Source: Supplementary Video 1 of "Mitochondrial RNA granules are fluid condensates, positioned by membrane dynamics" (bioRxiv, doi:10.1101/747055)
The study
The authors use super-resolution light microscopy, photobleaching and electron microscopy in cultured mammalian cells to examine mitochondrial RNA granules (MRGs), small bodies in the mitochondrial matrix that contain newly made mitochondrial RNA and RNA-binding proteins.

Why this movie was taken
It is part of the live-cell description of granule behaviour. COS-7 cells stably express FASTKD2-eGFP (green), an MRG protein; no drug or other perturbation is stated. Bright spots are MRGs; the dimmer green is free FASTKD2 filling the mitochondrial matrix, so it outlines the mitochondria. There is one panel, imaged by structured illumination microscopy (SIM) at 37 °C. The matching figure gives one image every 3 s; if every movie frame is one time point, the 111 frames cover about 5.5 min, but no clock is printed. Scale bar 2 µm. Identification rests on the file's label, Movie S1; a companion movie shows U2OS cells.

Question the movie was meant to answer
How do individual MRGs behave over time, in relation to each other and to the mitochondria that contain them?

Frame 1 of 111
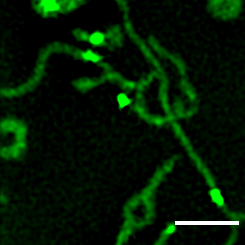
The mitochondria of this COS-7 cell carry their RNA-handling machinery inside the matrix, where transcripts made from mtDNA gather with RNA-binding proteins into MRGs. FASTKD2, one of those proteins, supports mitochondrial RNA handling and ribosome assembly in other work. Its eGFP fusion here both condenses in granules and spreads dimly through the matrix, so each granule can be followed together with its host. MRGs have no membrane of their own, so they could in principle fuse, exchange contents or drift. The host tubule also moves, divides and fuses, and may carry or redistribute them. The movie asks which of these happens.

At the start, about six granules are spaced singly among thin, branched tubules, a ring and a few swollen mitochondria, while long stretches of matrix hold none. Most granules sit along a tubule and fill its width, although one lies at a tubule tip and another has little visible matrix around it, perhaps because its host leaves the focal plane. Two granules lie less than a micrometre apart but apparently in separate mitochondria, so the membranes probably keep them from meeting. The granule in the curved tubule is elongated, which could mean two unresolved granules or one stretched one. Saturated display exaggerates granule size.

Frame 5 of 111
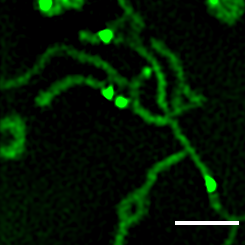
The MRG in the curved tubule moves through the network quickly, reaching a branch point and ending up in the other arm. It covers a little over 1 µm in four frames (about 12 s at 3 s per frame). It finishes at the inner end of the lower tubule, whose free tip extends about as far the opposite way, leaving the upper arm empty. Probably the tubules slide or remodel at the junction and carry the granule, although it could also have passed through continuous matrix. It looks two-lobed on the way and compact on arrival, as if deformed or made of two parts, though movement during SIM acquisition can split a spot.

It stops about 0.5 µm from the neighbouring granule, and the two stay distinct, so there is no fusion yet. Elsewhere, a granule at a tubule tip leaves view as its tubule withdraws, a small spot appears on a side branch, and the looped mitochondrion touches the long tubule and stays there, possibly docking or fusing.

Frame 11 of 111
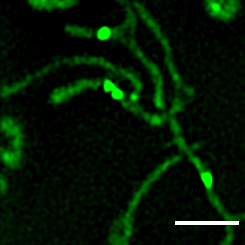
Two MRGs come into contact, apparently as their mitochondria draw together end to end. Their centres close from about 0.5 to 0.35 µm; a dark gap narrows, and from frame 9 a bright bridge joins them. The lower tubule's free tip moves inward meanwhile, so host movement probably contributes. The pair stays two-lobed for at least 6 s, instead of rounding into one body. This could be early fusion, slow coalescence, or granules pressed together across still-separate membranes; display saturation and the SIM resolution limit could create the apparent bridge.

The weaker granule on the side branch also shifts nearly 1 µm toward the pair as its branch swings and reorganises, but remains separate. The upper granule holds almost still while its tubule's tip extends about 0.5 µm beyond it, so matrix can move without carrying an MRG along. The looped mitochondrion's swollen part slides away while its end stays at the long tubule, which supports attachment there without proving fusion.

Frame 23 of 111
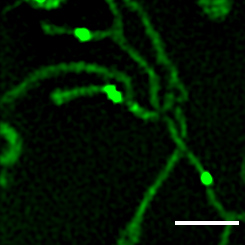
The paired MRGs stay in contact for roughly 36 s and begin to draw together, though they have not become one round body. Through frame 20 they keep a deep waist and a combined length of about 0.7 to 0.8 µm, even as the surrounding tubules shift; from frame 21 the pair shortens to about 0.65 µm and the waist becomes shallow. This would fit slow, viscous coalescence, since a freely flowing droplet this small should probably round up faster. Granules docked side by side and tilting out of the focal plane, or an intervening membrane, remain possible. The jagged outline at frame 17 is brief and could be motion during SIM acquisition.

The fainter granule does not join them. As its side branch swings against the short tubule, it comes to lie along that tubule, backs away to nearly 0.9 µm, then returns to about 0.7 µm.

The upper granule finally shifts about 0.7 µm along with its tubule: the tip extends first, and the granule makes most of its move after frame 19. Extension and granule transport are therefore linked but not simultaneous, perhaps through tension or tethering. The long tubule's granule barely moves, so motion is local to each host.

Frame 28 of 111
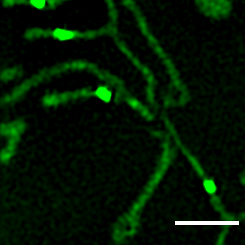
The two touching MRGs now come to look like one body, which favours fusion over docking. The waist is only a faint notch in frames 24 to 26 and is gone by frame 27, nearly a minute after contact, while the pair shortens from about 0.65 to 0.5 µm into a compact oval that is still not round. Its projected area is about 1.5 times that of either granule before contact, close to the 1.6 expected if two droplets add their volumes. This gradual shortening fits slow, viscous coalescence, although rotation or display saturation could hide two lobes. The pair also retreats about 0.3 µm with the short tubule, opening a dark gap to the arched tubule. Sharing one host makes a membrane between them less likely. The fainter granule stays with the arched tubule, now about 1 µm away.

The upper granule travels roughly 0.6 µm outward, mostly between frames 24 and 26, while its tip advances by nearly the same amount. This time they move almost together, so the lag seen earlier is not fixed. The granule ends up elongated, possibly stretched along its tubule.

By frame 28 the looped mitochondrion's end bends alongside the long tubule instead of meeting it, which weakens the case for fusion there.

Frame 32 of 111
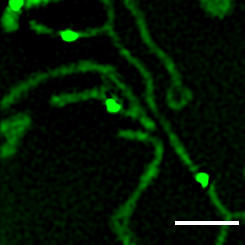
The merged MRG behaves as one cohesive but deformable body, which strengthens the case for fusion. As the short tubule's inner end closes on the arched tubule, the granule stretches through frames 30 and 31 into a body with a tapered tail pointing that way. By frame 32 it is compact again, about 0.45 µm from where it began. It never splits, and the shape recovers within one frame, so shape alone does not prove rigidity or slow flow. Pull from the remodelling tubule could explain the stretch, although rotation of two unresolved lobes or motion during SIM acquisition remains possible. The fainter granule blurs into the arched tubule's matrix signal and can no longer be followed confidently.

The upper granule also rounds by frame 30, then becomes slightly oval, so its elongation was partly reversible.

The looped mitochondrion sends its bent end about 1 µm away from the long tubule, mostly by frame 30, leaving a clear gap: their contact was probably docking or overlap. The long tubule's granule, earlier nearly still, shifts about 0.3 µm as its host moves.

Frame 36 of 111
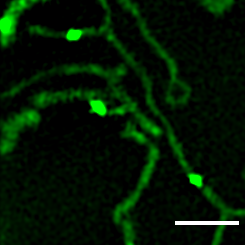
The merged MRG stays one body while its short tubule slides away from the arched tubule, strengthening the case for fusion over transient docking. Granule and free tip move about 0.5 µm the same way in gradual steps, so the host probably carries the granule, perhaps by motor pull. The granule stays oval instead of rounding fully, consistent with a viscous body or with confinement, though display saturation could still hide two lobes. A short bright segment beside it at frames 35 and 36 could be the fainter granule returning, or only denser matrix.

The arched tubule pushes out a short side branch at frame 33 toward the long tubule. It persists without clearly joining, while the lower tubule's hooked end folds up beside the arched one. The short tubule's tip nearly reaches the swollen mitochondrion, but fusion is not shown.

The corner granule travels about 0.7 µm, mostly by frame 34, as its host's end extends. The long tubule's granule shifts another 0.2 µm or so with its host instead of going back, and the upper one shifts only slightly.

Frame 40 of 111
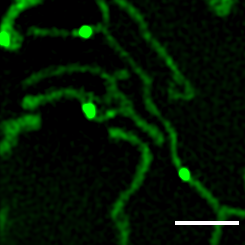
The merged MRG keeps travelling with its short tubule and still does not split. Granule and free tip retreat together by about 0.3 µm, so the host probably carries it. By frame 37 the tubule's inner end bends sharply and the granule's long axis has turned to follow it, staying oval. The granule therefore seems aligned or confined by its narrow host, so its lack of rounding says little about viscosity. A thin strand now links it to the brighter short segment, which persists but still cannot be identified as the fainter granule.

The upper granule rounds up and moves about 0.35 µm back toward the branch point while its tubule's tip stays nearly still. The branch point also comes closer, so the granule shifts relative to both ends. Probably it slides through the matrix, or the tubule stretches on one side and shortens on the other; MRGs need not be fixed to one site.

The arched tubule retracts its free end nearly 1 µm, with no granule there. The corner and long-tubule granules each shift about 0.4 µm as their hosts move.

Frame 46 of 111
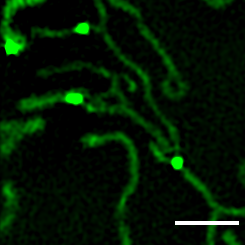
The merged MRG slides about 0.6 µm toward its short tubule's free tip, while that tip advances only about 0.2 µm, so host translation alone does not explain the move. The sharp bend beside it straightens, and from frame 44 the granule's long axis swings round to follow the tubule. Probably the tubule reels in or reshapes around it, though sliding through the matrix is possible. It stays one oval body, and the dimmer segment behind it keeps pace, as if both share continuous matrix.

The long tubule sprouts a short branch beside its granule from about frame 42, and by frame 46 that granule, shifted about 0.4 µm, sits at the junction. The arched tubule's end lies against the same site, so this could be fusion or overlap, and one case cannot show that MRGs mark branching sites.

The lower tubule extends its free tip almost 0.9 µm without a granule there: remodelling does not require a visible MRG nearby. A separate granule-free tubule beside the long one keeps its end curled in a ring, which was already present before this interval and only briefly opened at frame 40.

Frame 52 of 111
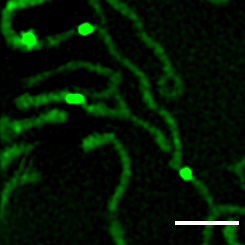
The MRGs now move according to what their own hosts do. The corner granule travels about 0.55 µm, nearly all by frame 49, as the end of its mitochondrion sweeps toward the upper tubule. It then holds while some matrix extends past it. The upper tubule's free tip draws back about half a micrometre without displacing its granule much, and the two ends stay separated by a narrow gap.

The long tubule's granule shifts about 0.4 µm toward the distal branch point, which stays nearly fixed, so the granule moves relative to its network and not only with it. The short branch beside it shrinks to a stub that the granule leaves behind, and the arched tubule's end separates, weakening the case for fusion and for a lasting branch site at this MRG.

The merged MRG barely moves and remains one oval aligned with its tubule, consistent with stable fusion and confinement. Beside it, the swollen mitochondrion extends about 0.7 µm with no granule at its tip, and the arched tubule's side spur disappears by frame 52.

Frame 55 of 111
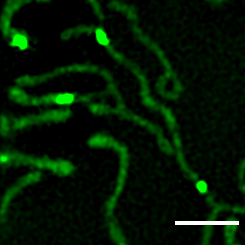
The upper MRG reaches a branch point and turns into the long tubule's trunk. It travels about 0.6 µm, fastest after frame 54, and its long axis swings to follow the trunk. The free tip of its side arm retracts by nearly the same distance while the branch point stays put. The arm therefore seems reeled through the junction with the granule aboard, probably by tension along the trunk. The corner granule shifts about 0.3 µm the other way, widening the gap between them.

In the same trunk, the other granule moves about 0.6 µm toward the almost fixed distal branch point, again changing its place within the network.

The merged MRG stays one body, moving about 0.3 µm with its host's tip. The brighter segment behind it now stays put and their link fades, which weakens my suggestion of shared matrix.

A mitochondrion below extends about 1.4 µm, probably motor-driven, with no granule at its tip. A small spot, possibly another MRG, appears farther back at the field edge.

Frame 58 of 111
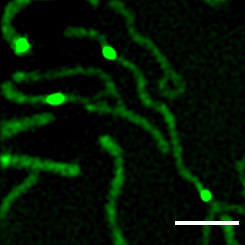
The long tubule's network comes apart beside the upper MRG, probably by fission at the branch point, although detachment of an overlapping tubule would look similar. The outer part of the trunk withdraws step by step, almost out of view by frame 58, while the granule moves about 0.5 µm the opposite way, fastest between frames 55 and 56. Release of tension could drive this decelerating recoil, though a pull from farther along is possible. The side arm remains connected and lengthens behind the granule while its tip barely moves, so my idea of reeling in the whole arm does not hold here. One event cannot show that MRGs mark fission sites.

The trunk's other granule advances about 0.3 µm, mostly after frame 57, almost reaching the distal branch point.

The merged MRG and its host's tip again move together by about 0.3 µm, without splitting. Below it, two mitochondrial ends without visible granules retract about 0.4 to 0.5 µm, so remodelling continues independently of visible MRGs.

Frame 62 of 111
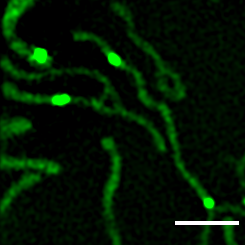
The long tubule now carries its two MRGs together. Both granules and the side arm's free tip shift about 0.25 µm toward the distal branch point, and the distance between the granules hardly changes. The tubule therefore seems to slide along its length, probably under motor pull or residual tension after the earlier separation. The leading granule reaches the branch point, but does not enter a branch.

The corner granule travels about 0.65 µm with its extending mitochondrion, steadily until frame 61, then almost stops as matrix becomes visible beyond it. This fits transport by the host rather than free drift through the matrix.

The merged MRG shifts only about 0.2 µm and stays one oval. A thin strand again links it to the segment behind it, which forms a small loop with the arched tubule, by fusion or overlap. Meanwhile the arched tubule extends its end about 0.6 µm, mostly after frame 60. Below, two mitochondria retract 0.6 to 0.8 µm, and the possible MRG in one leaves the field, probably carried along.

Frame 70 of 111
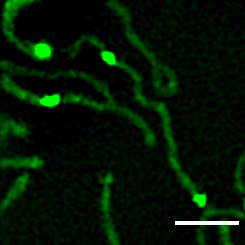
The long tubule's MRG draws back about 0.3 µm from the distal branch point. At frame 70 alone, a narrow dark gap divides it from the two branches, which then look like one continuous arch, whereas at frame 69 the granule still meets them. A gap seen in a single frame does not establish fission: it could be a connection too thin or dim to see, a very recent break, or separation of overlapping tubules. Nearby hosts shift similarly, so the small retreat may be shared drift.

The merged MRG stays intact, nearly still until frame 69, then jumps about 0.3 µm away from the segment behind it. The segment has meanwhile closed in, and the small loop collapses into a Y, suggesting that host remodelling sets the spacing.

The corner granule barely travels but rounds up as the matrix beyond it disappears, leaving it at its host's tip. Below, a granule-free end retracts about 1.1 µm, mostly after frame 63.

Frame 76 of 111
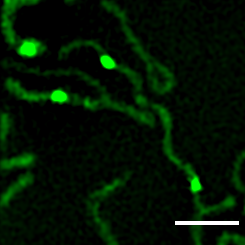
The long tubule's MRG stays linked to the distal branch point. By frame 71 a thin strand of matrix spans the gap seen one frame before, which was therefore either a constriction too dim to see or a separation that quickly re-fused. The granule then moves about 0.5 µm away from the nearly fixed branch point while the connecting stem lengthens, reversing its earlier approach. One branch meanwhile becomes a short, free-ended arm, having retracted or detached.

The merged MRG also regains continuous matrix on its far side by frame 71, which renews support for a shared host with that segment. It first backs up slightly, then from frame 73 moves about 0.4 to 0.5 µm toward the segment as its host's free end slides into view, so the tubule probably carries it. It becomes more compact but never splits.

The upper tubule's side arm nearly touches the corner granule's host at frame 71, then separates without visible granule exchange. The corner granule draws back about 0.45 µm, more than its tip does, uncovering matrix beyond it.

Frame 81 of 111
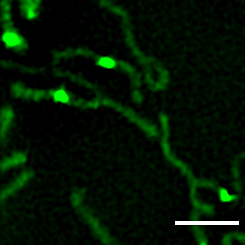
The long tubule's MRG is drawn into a newly formed branch, probably as motors pull a thin tubule out of the host (in other work, kinesin-1 does this). A faint branch appears beside the granule by frame 77, and the granule backs up to its base by frame 78. In frame 79 it stretches round the corner into a bent thread about 0.7 µm long, then is compact again inside the branch by frame 80, ending nearly 1 µm from where it began. This supports a deformable, cohesive body, although fast movement during SIM acquisition could smear it. The older neighbouring arm meanwhile shortens by about 0.5 µm.

The same tubule separates between its two MRGs around frames 79 to 80, and the ends draw about 0.8 µm apart. This is probably fission, and it lies well over 1 µm from either granule, so a nearby MRG is not required.

The corner granule moves about 0.6 µm with its host's tip, while the merged MRG barely moves and remains intact.

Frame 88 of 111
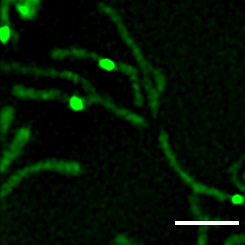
The long tubule's MRG completes its turn into the new branch: still L-shaped at first, it straightens, becomes compact by frame 83 about 0.35 µm farther on, then almost stops. Its shape again recovers once it passes the bend, supporting a cohesive, deformable body. The older arm meanwhile disappears and trunk and branch straighten into one line, as if tension were redistributed. The severed trunk end retracts another 0.6 µm without rejoining, strengthening the case for fission.

The merged MRG, still until frame 83, shifts about 0.5 µm toward the junction with the arched tubule while its host's free tip barely moves. Its distance to the tip grows as the segment ahead shortens, so whole-host transport cannot explain this; it slides through matrix, or the tubule stretches behind it and shortens ahead. It stays one body and ends rounder.

Another MRG, which came into view at frame 79 in the end of a neighbouring mitochondrion, lies about 0.9 µm from the corner granule around frame 85. The two stay in separate hosts and do not meet, so proximity alone does not bring fusion.

Below, a mitochondrion with no granule visible at its tip extends about 1.5 µm at a steady pace, probably motor-driven, while the upper MRG barely moves.

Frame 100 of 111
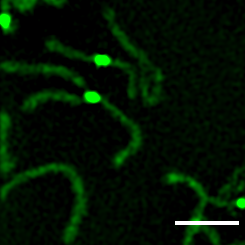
The merged MRG is probably carried by its short tubule this time: from frame 90 to 96 granule and inner tip move about 0.5 µm the same way, roughly keeping their spacing. The granule reaches the junction and becomes oval along the tubule again, so its rounder shape was temporary. It stays one body. The arched tubule's end meanwhile draws away beside it; a gap at frame 96 is nearly bridged at frame 98, so this could be fission, a very thin link or the parting of overlapping tubules. Beyond the granule, the granule-free end lengthens about 0.7 µm and hooks over.

The long tubule's severed end is displaced about 1.4 µm, fastest between frames 92 and 96, and never rejoins, further supporting fission. Its MRG, like the upper one, shifts only about 0.2 µm, so large remodelling need not move a granule in the same host. The corner granule, in contrast, travels about 0.65 µm after frame 93 with its host, and its neighbour withdraws from view by about frame 92 without touching it. A dimmer spot, possibly another MRG, enters below the severed network from frame 90.

Below, the granule-free mitochondrion extends another 2.4 µm or so round a bend, fastest between frames 90 and 94, probably following a curved microtubule.

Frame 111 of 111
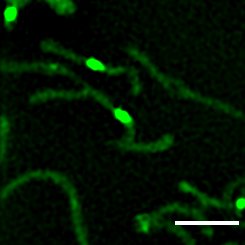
The merged MRG leaves its junction and travels about 1.1 µm along its tubule, roughly half of that after frame 109. The hooked end beyond it flips outward by more than 1.5 µm by frame 104, then nearly stops, so the granule moves mostly after its host's tip has settled. Matrix shortens ahead of the granule while a new stem appears behind it. It either slides through matrix or the tubule is pulled through the junction with it aboard, probably under tension. The granule stays oval along its host.

The arched tubule's gap is bridged from frame 104 and becomes a continuous Y by frame 107. The possible break there was therefore transient or never complete, with overlap still possible.

The other clearly identified MRGs shift about 0.3 µm or less. In contrast, the dimmer spot that may be another MRG is swept more than 1.5 µm with the mitochondrial ends that reorganise near the long tubule's granule. Beside the upper MRG, a granule-free tubule unfolds its loop and extends over 2 µm.

Since its lobes became indistinguishable at frame 27, the merged MRG has not visibly split for about 4 min, supporting stable fusion, though resolution cannot prove complete mixing.

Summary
MRGs gather new mitochondrial RNA and binding proteins inside the matrix without a membrane, so they can in principle meet, while their narrow, moving hosts limit where and when. Assuming 3 s per frame, one FASTKD2 granule crossed a branch point by about 12 s. It touched another by about 24 s (frame 9), as their hosts drew together. The pair kept a deep waist until about 57 s, then shortened in steps (from frame 21) until the waist was gone at about 78 s (frame 27). The resulting body covered about 1.5 times the area of either granule, stretched at 87–90 s and recovered, then stayed in one piece to the end, about 4 min later. Other granules remained single, often travelling with tubule ends, probably pulled by motors or tension, although some moved relative to nearby tips and junctions. Around 230–250 s, the long tubule's granule bent into a new branch and became compact again. Its trunk separated at about 235 s, probably by fission, leaving one granule on each side. Extensive remodelling also occurred where no granule was visible.

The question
The movie answers this partly. MRGs persist as discrete, deformable bodies. Two meet and probably fuse (frames 5–28), and no visible split follows through frame 111. A pair in the companion U2OS movie likewise loses its waist, but two sequences cannot give a fusion rate, and saturated display and SIM resolution cannot exclude close docking. FASTKD2 in one colour cannot show whether contents mix. Nearness is not enough: two granules in separate hosts came within about 0.9 µm (frames 84–85) and parted.

Hosts clearly influence granule position: granules accompany tubule movements (frames 33–36, 59–62) and turn at branches (53–55, 77–83). The coupling is incomplete, because granules also shift relative to tips or junctions (37–40, 84–88, 109–111). Whether they slide through matrix or tubules stretch around them remains unresolved.

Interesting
First, a granule bends into a thread while entering a branch, then recovers (frames 78–83). It may be viscoelastic and shaped by confinement. I am moderately confident, since motion blur could contribute. Faster imaging with an inner-membrane label, comparing shape recovery with tubule width, would test this.

Second, granules change their distance from host landmarks intermittently (frames 37–40, 84–88). They may alternate between tethering to the membrane or mtDNA and release. The movement is clear, the mechanism a guess. Photoactivated membrane or nucleoid landmarks could separate sliding from tubule stretching.

Third, the trunk separates between two granules, over 1 µm from either, and both segments inherit one (frames 79–80). In other work, midzone fission shares MRGs about equally between daughters, while many small daughters of peripheral fission receive none (PMC8431320), so this event fits but could be chance. The earlier separation near a granule (55–58) gives a different geometry. Imaging DRP1, MRGs and nucleoids across many fissions, against randomised positions, would test for bias; reducing DRP1 would test the effect on distribution.

